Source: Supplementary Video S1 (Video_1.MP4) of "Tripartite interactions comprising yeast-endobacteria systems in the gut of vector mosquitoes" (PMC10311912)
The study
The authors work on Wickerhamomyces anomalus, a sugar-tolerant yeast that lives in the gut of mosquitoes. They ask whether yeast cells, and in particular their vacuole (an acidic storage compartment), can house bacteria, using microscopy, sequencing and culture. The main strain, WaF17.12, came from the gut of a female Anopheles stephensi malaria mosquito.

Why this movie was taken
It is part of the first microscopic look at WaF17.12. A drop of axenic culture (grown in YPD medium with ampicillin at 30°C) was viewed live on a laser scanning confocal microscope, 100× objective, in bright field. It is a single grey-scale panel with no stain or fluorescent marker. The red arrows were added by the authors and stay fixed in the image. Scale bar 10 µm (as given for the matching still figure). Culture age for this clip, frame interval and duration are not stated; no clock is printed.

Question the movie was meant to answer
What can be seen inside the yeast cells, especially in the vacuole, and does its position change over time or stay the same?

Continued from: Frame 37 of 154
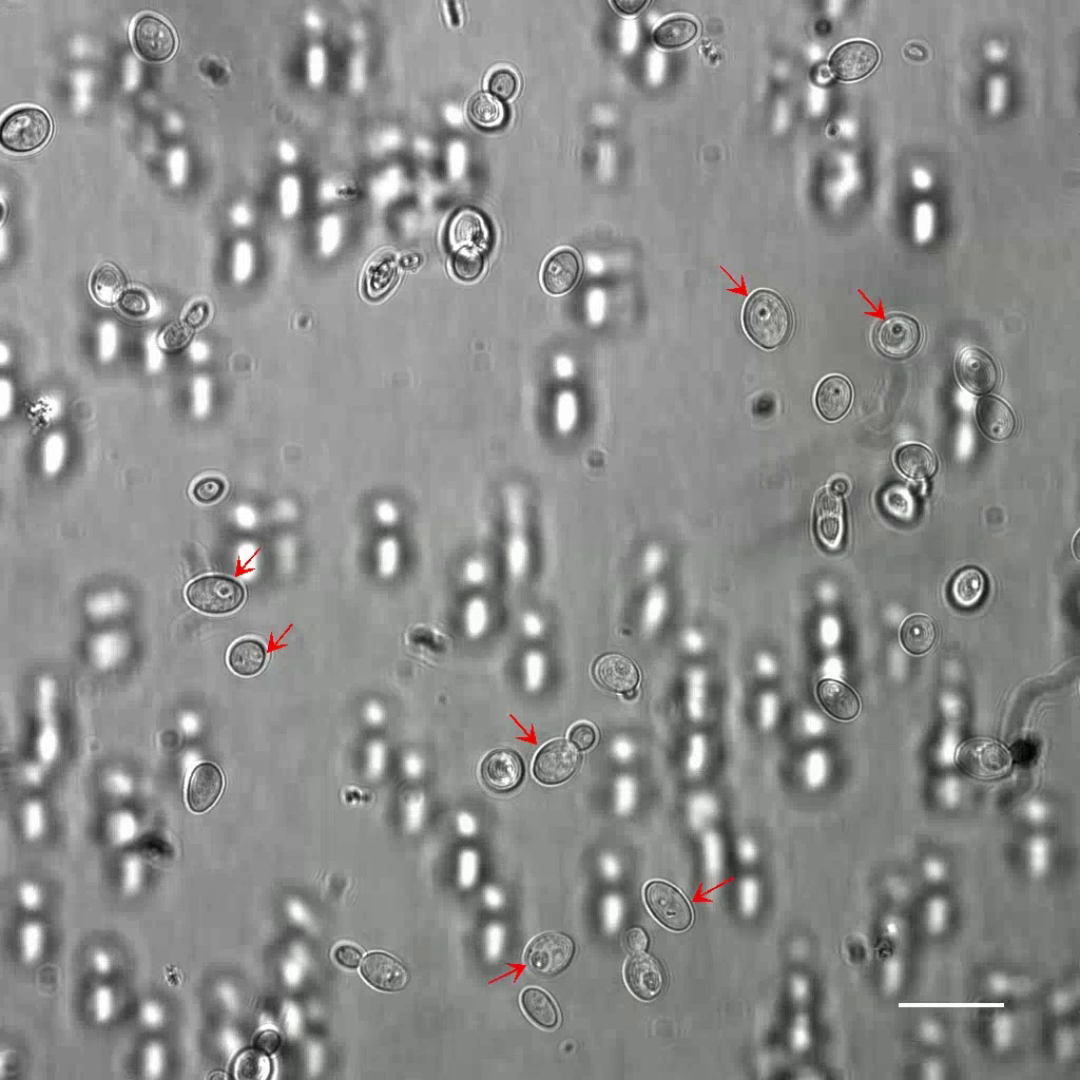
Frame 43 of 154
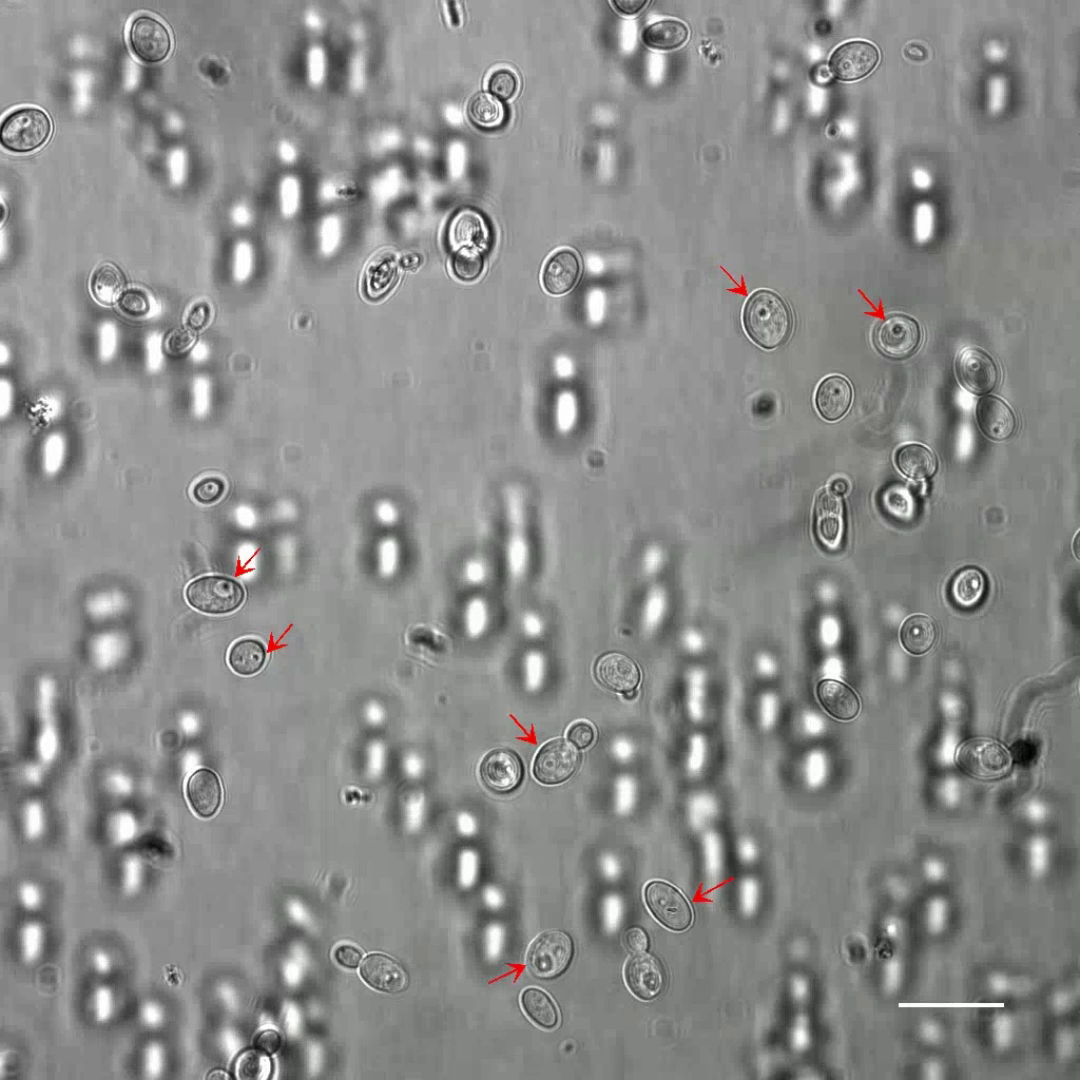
The inclusions keep jostling within still cells, and the lower-right arrowed oval keeps its rod-like profile. Its short dark bar, about 0.9 µm long, has moved some 0.4 µm closer to the cell's middle, while the wall holds its place. The bar keeps nearly the same length and angle as it moves, which suggests one short rod or two granules stuck together more than two free granules that happen to meet; it does not show free tumbling.

In the left oval, the body has become a darker spot about 0.45 µm away, against one side of the clear space, so it probably shifted and changed depth while still confined by the vacuolar membrane. In the small round arrowed cell, a distinct dark body is again in focus about 0.5 µm in from where it last lay beside the wall; the mark across the cell from it has stayed in place throughout, so this cell too holds a mobile and a fixed inclusion. A small ring is back in the central mother, and the tiny second dot is back in the upper-right oval. These returns argue against digestion. The main upper-right bodies do not move, and the lowest arrowed cell has tilted again. Thermal motion remains sufficient.

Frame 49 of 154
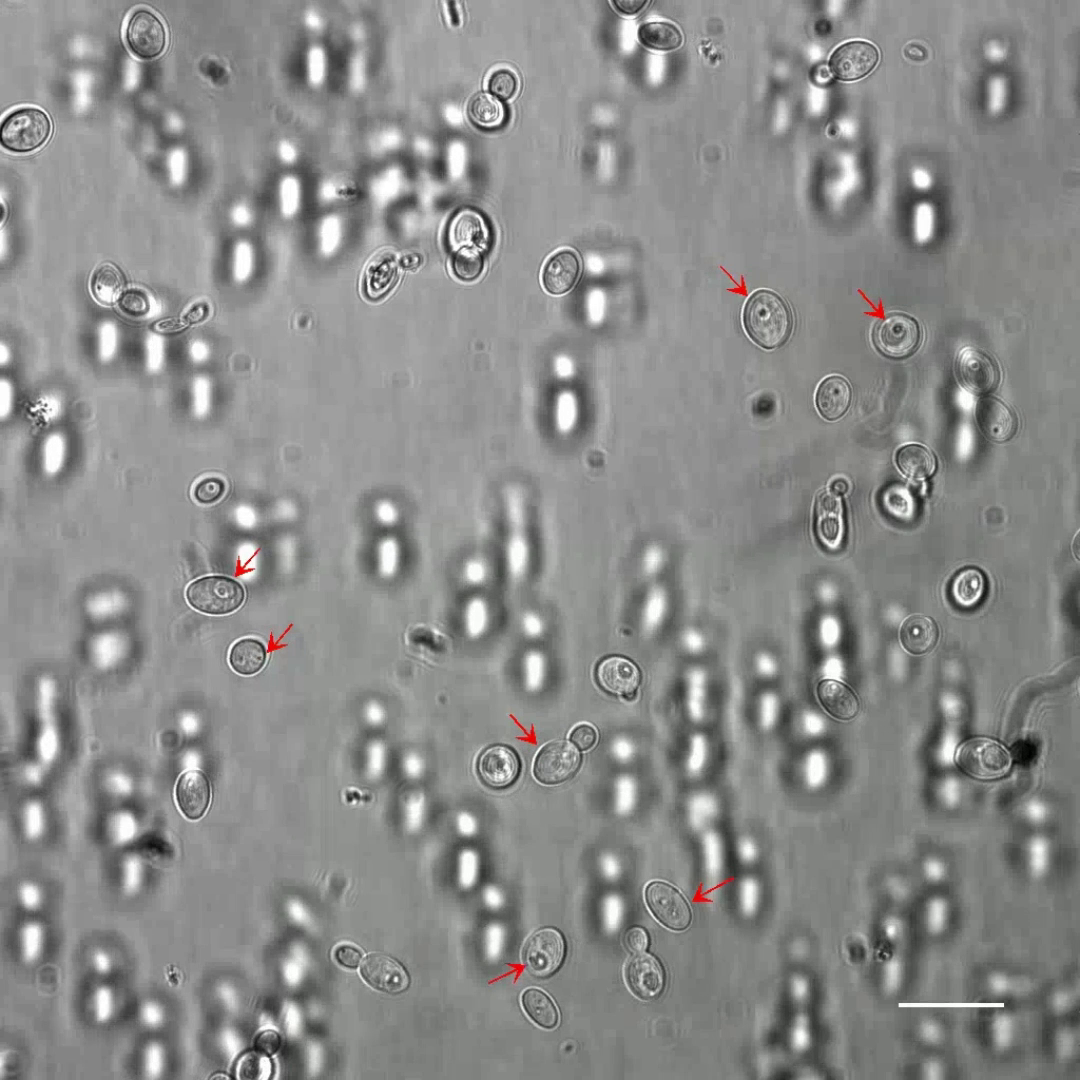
The bodies inside the stationary yeasts keep reversing their appearance, which points to movement through the focal plane rather than a change in what they are. In the left oval, the dark spot is again a pale-centred ring, about 0.6 µm away within the same clear space. Having gone from ring to spot and back, it is probably wandering sideways and in depth in vacuolar sap, still held by the membrane. The lower-right oval has lost its dark bar, leaving faint marks beside a bright glint. In the small round cell the mobile body is back beside the wall, small and dim, while the fixed mark across from it is unchanged.

The central mother's ring has faded, but its wall and bud also look different, and an unarrowed budding cell near the centre shows a bright body in a clear rounded compartment together with a darker wall. Several other outlines change slightly as well. These cells have probably tilted or shifted a little in depth, so this step is weaker evidence of movement inside them. The main upper-right bodies stay nearly fixed. Thermal motion still suffices, and nothing here identifies bacteria.

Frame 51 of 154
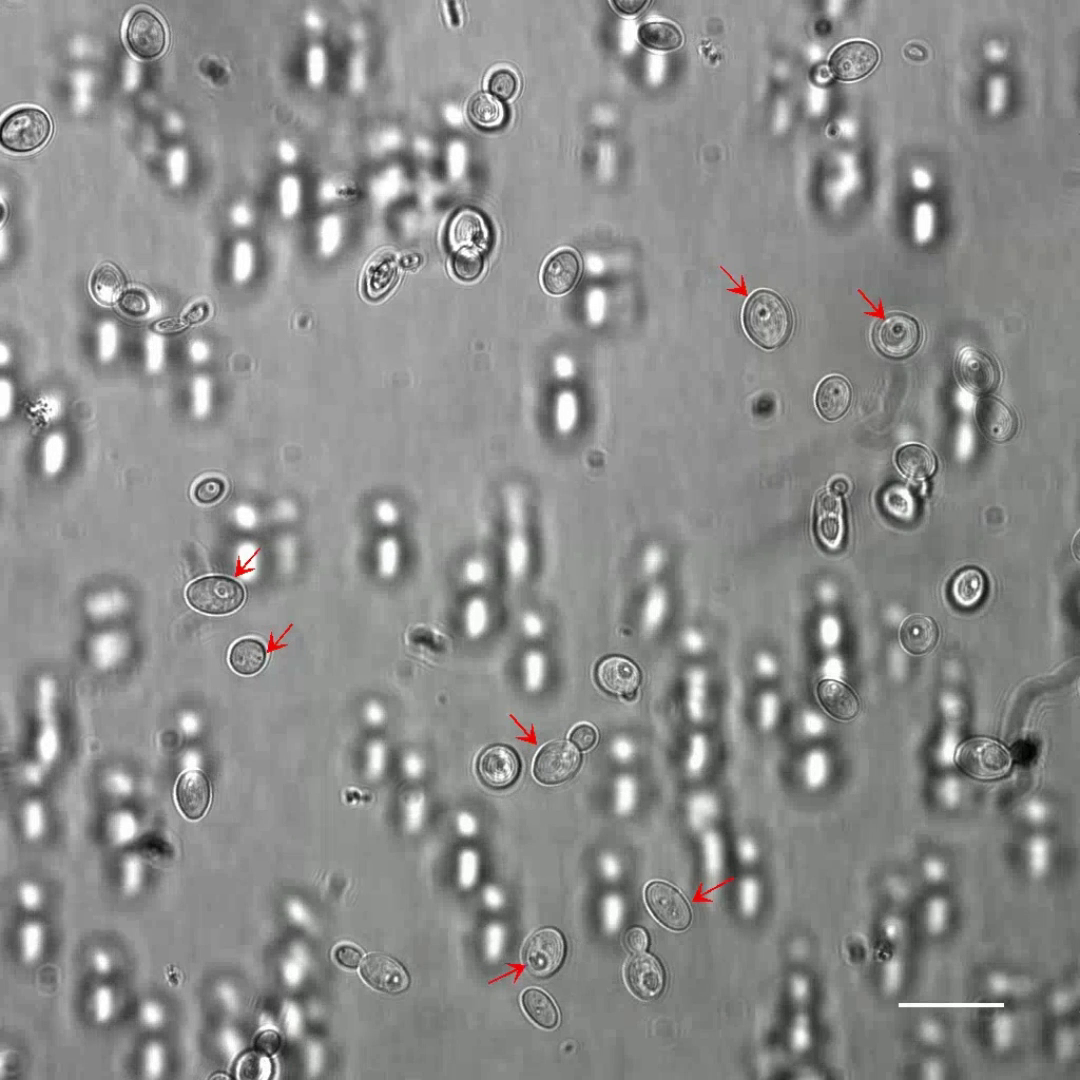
The yeasts and their inclusions show no convincing change over these two frames. The left oval keeps its pale-centred ring in the same part of the clear space, the lower-right oval keeps its faint small marks, and the two upper-right arrowed cells keep their compact dark bodies in place. Even the loose lowest arrowed cell has not tilted, and no bud has grown.

This stillness probably does not mean the bodies have settled or become tethered. Randomly jostled particles that shift visibly over six frames should cover more than half that distance in two, and separate cells would not all pause together. The movie more likely holds or repeats an acquired image here, so the frame count may not track real time evenly. The interval therefore neither supports nor weakens the picture of loose bodies in vacuolar sap, and it adds nothing on whether they are bacteria or granules.

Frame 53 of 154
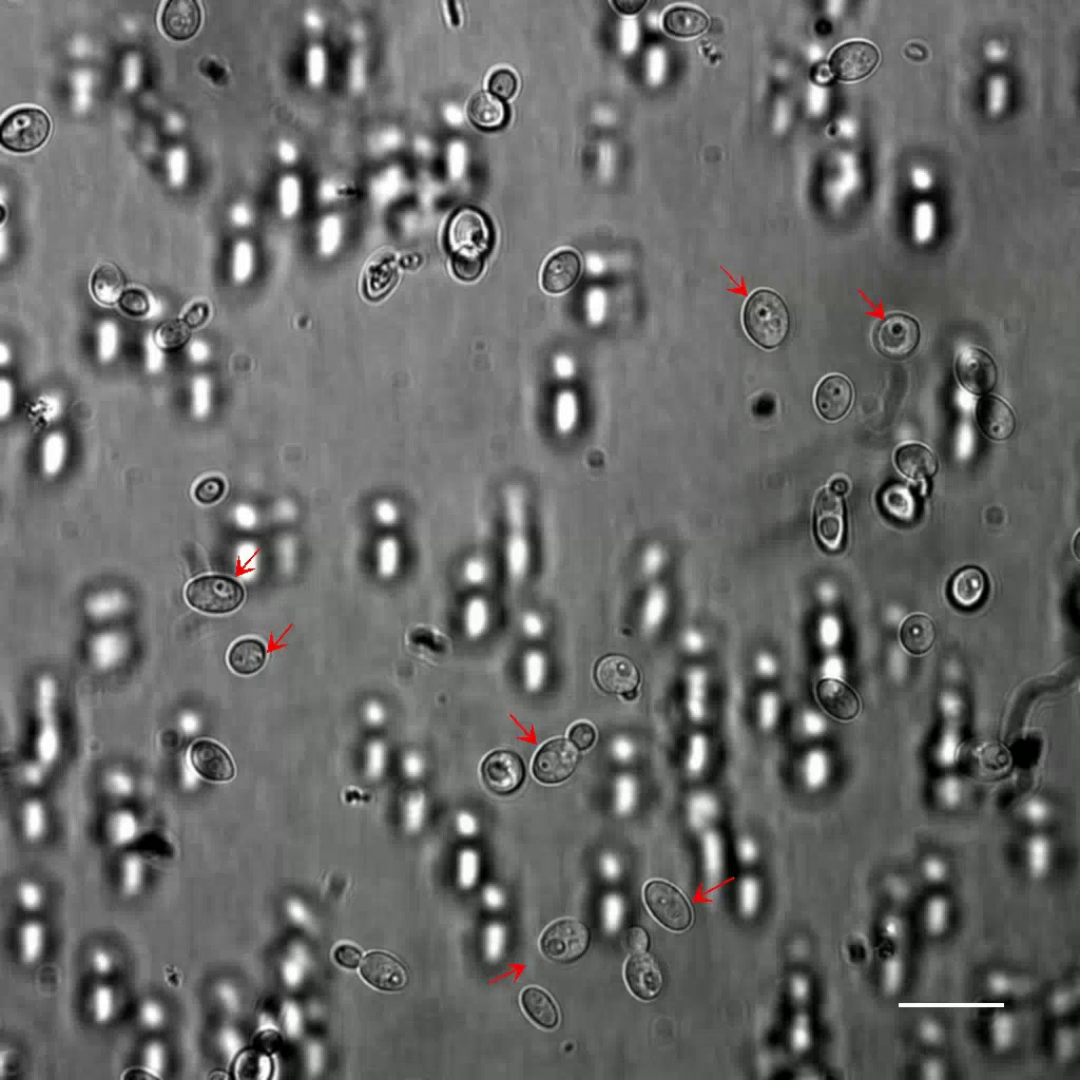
The yeasts are not responding to anything here: the recording has gone back to its start. Several loose cells, including the lowest arrowed one, jump about 2.5-4 µm in the same direction in a single frame and the overall contrast changes, while attached cells keep their places. Every cell and every inclusion now matches its place and appearance at frame 1, which drifting yeasts and jostled particles could not do by chance.

The bodies are reset along with the cells. In the central mother a dark body again lies near the side, and in the left oval the body is a dark spot at the other end of the same clear space. Repeats of this sequence would not be independent evidence of wandering bodies.

Because the loose cells all jump back the same way, they must have drifted together the opposite way over the preceding images. A slow flow or slide of the medium therefore probably added to the thermal jostling of whole yeasts. That drift cannot explain bodies that moved inside attached cells. In the upper-right round cell, the compact body looks darker only because the contrast changed, and it keeps its position. Nothing new separates bacteria from granules.

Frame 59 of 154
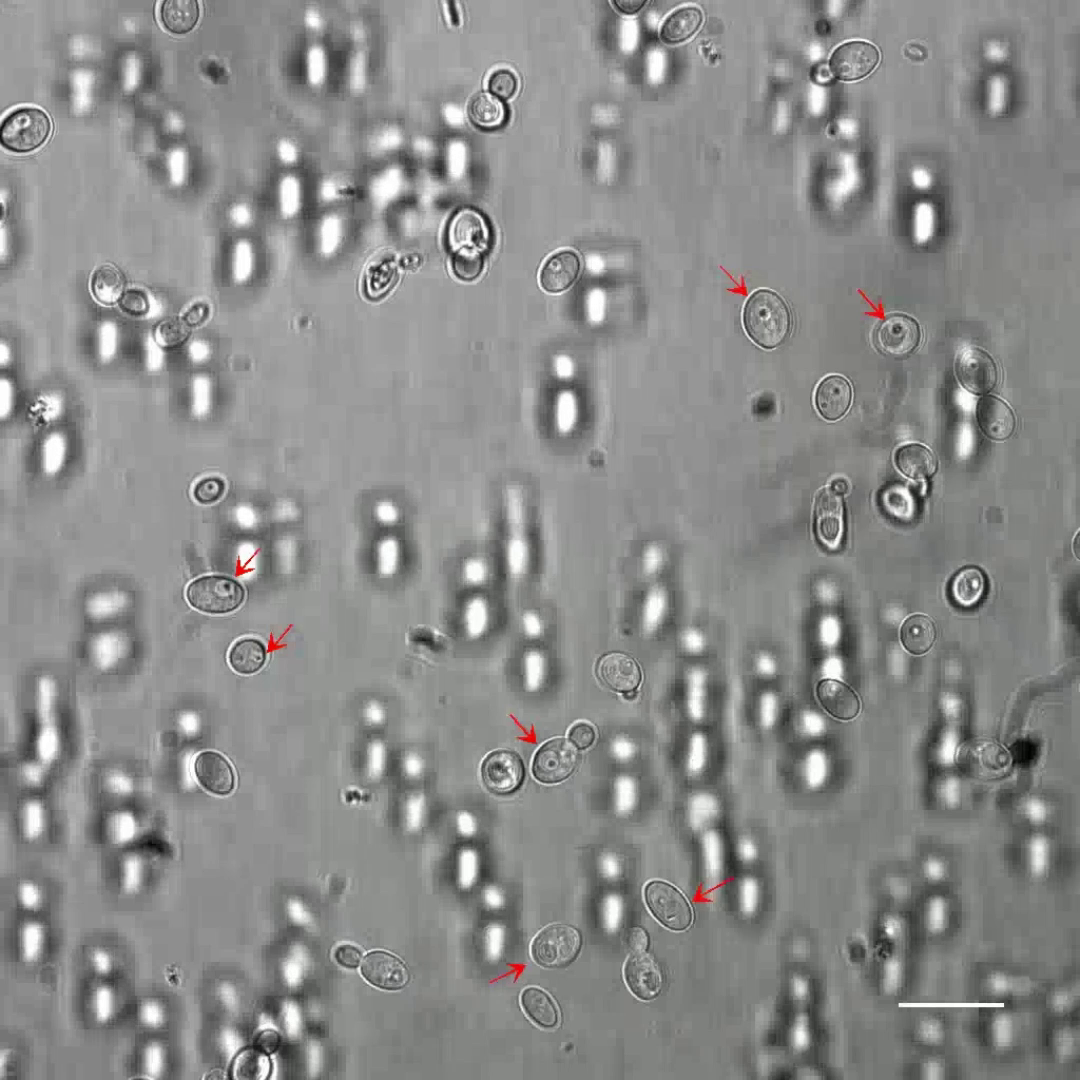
The inclusions shift again inside cells that keep their place, but this is the step already seen between frames 1 and 7. In the central mother the dark body moves about 0.7 µm from the side toward the middle, and in the left oval the dark spot moves about as far across its clear space, as expected of a particle loose in vacuolar sap. Loose whole yeasts, including the lowest arrowed one, move up to about 1 µm in differing directions in this step, as thermal jostling would produce. The bodies in the two upper-right cells stay fixed. The overall contrast also returns to its brighter, flatter level at the last frame, which explains why dark bodies look sharper without any change in the cells.

The displacements match those after the first frame, so this is not independent evidence. The yeasts hold one pose through the interval and then change in a single step.

The lower-right oval shows a short, thin dark bar near one side, about two thirds of a micrometre long but faint, so its shape alone does not identify it.

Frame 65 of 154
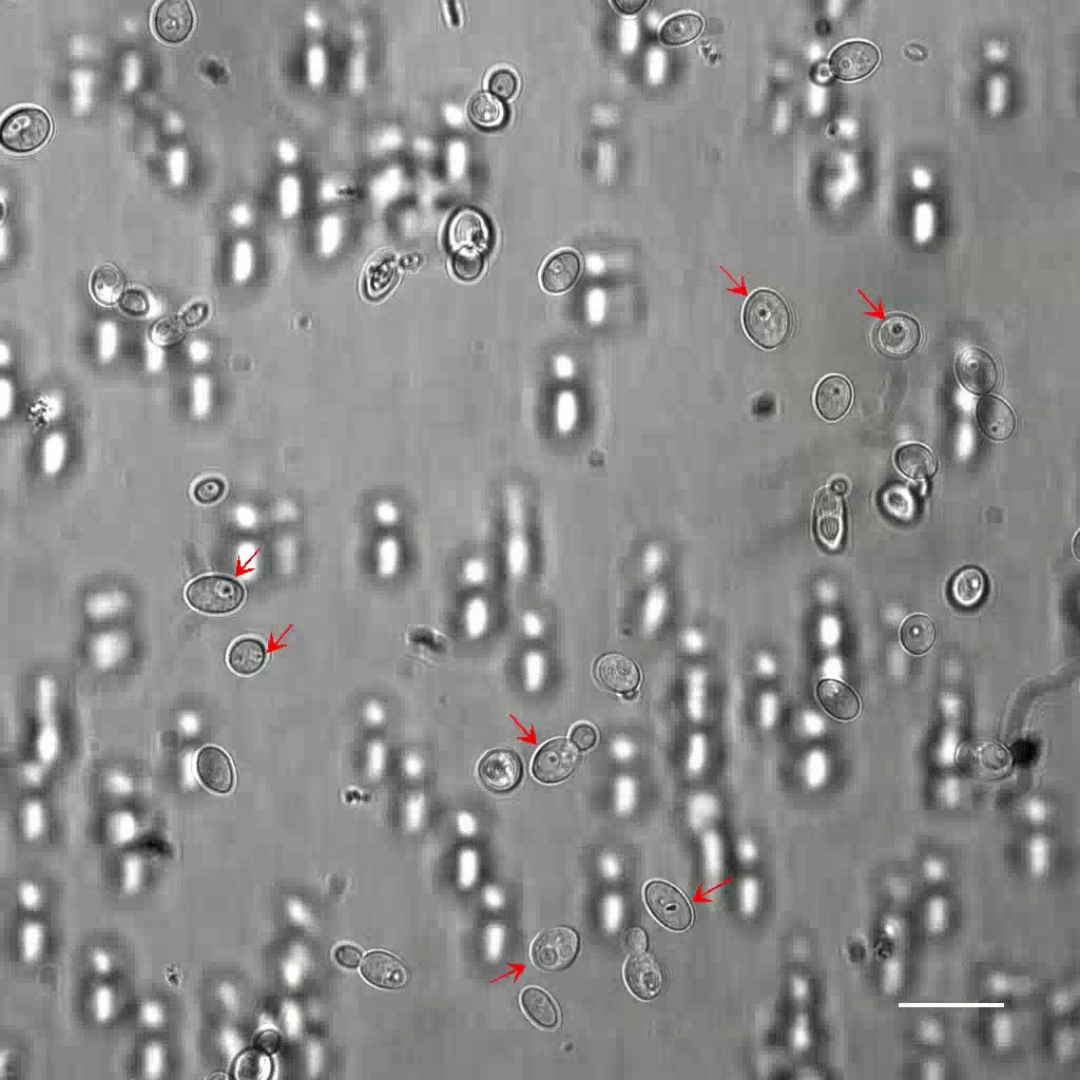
The lower-right arrowed yeast again shows a sharp, dark rod about 1 µm long near its middle, but this is the moment seen at frame 13 replayed. The lowest arrowed cell shows the same two rounded compartments, the left oval's body makes the same 0.3 µm shift within its clear space, and the central mother's body makes the same 0.4 µm move toward the bud. Loosely jostled particles and drifting yeasts would not repeat one joint sequence by chance. The rod's return here is therefore not a new sighting.

The cells hold one pose and change together only at the last frame. Each step thus joins two snapshots an unknown time apart, which leaves the path and speed of the bodies hidden. Bodies loose in vacuolar sap remain the likeliest reading, with a bacterium and paired granules both still possible.

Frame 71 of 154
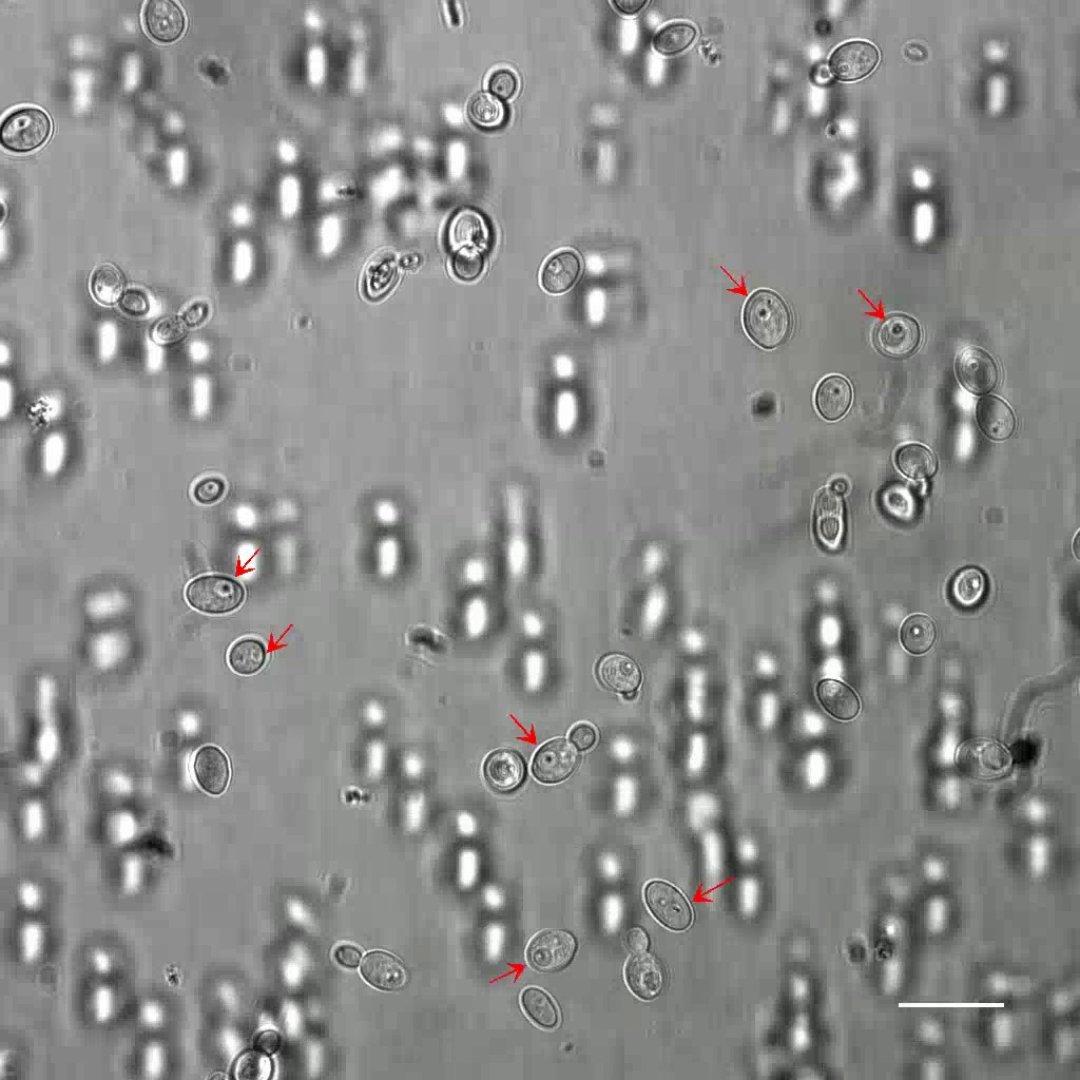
The yeasts again hold one pose and then change together at the last frame, and the change matches the one described at frame 19, as expected in a replay. In the lower-right oval the sharp dark rod gives way to a smaller, oblique mark about half a micrometre away, while the bright spot nearby stays fixed. The central mother's body turns darker and rounder about 0.4 µm farther from the bud, the tiny second dot appears in the upper-right oval, and the lowest arrowed cell tilts to show one compartment. These are not new observations of turning or drift.

One detail not noted at frame 19 is in the unarrowed cell with a small bud near the centre. A bright body becomes distinct inside a rounded, clear compartment, probably the vacuole, though the cell also shifts slightly. A refractile particle can look bright or dark depending on depth, so brightness alone does not mark a different kind of body. Similar inclusions may therefore be commoner than the arrows suggest, but bacteria and storage granules remain unresolved.

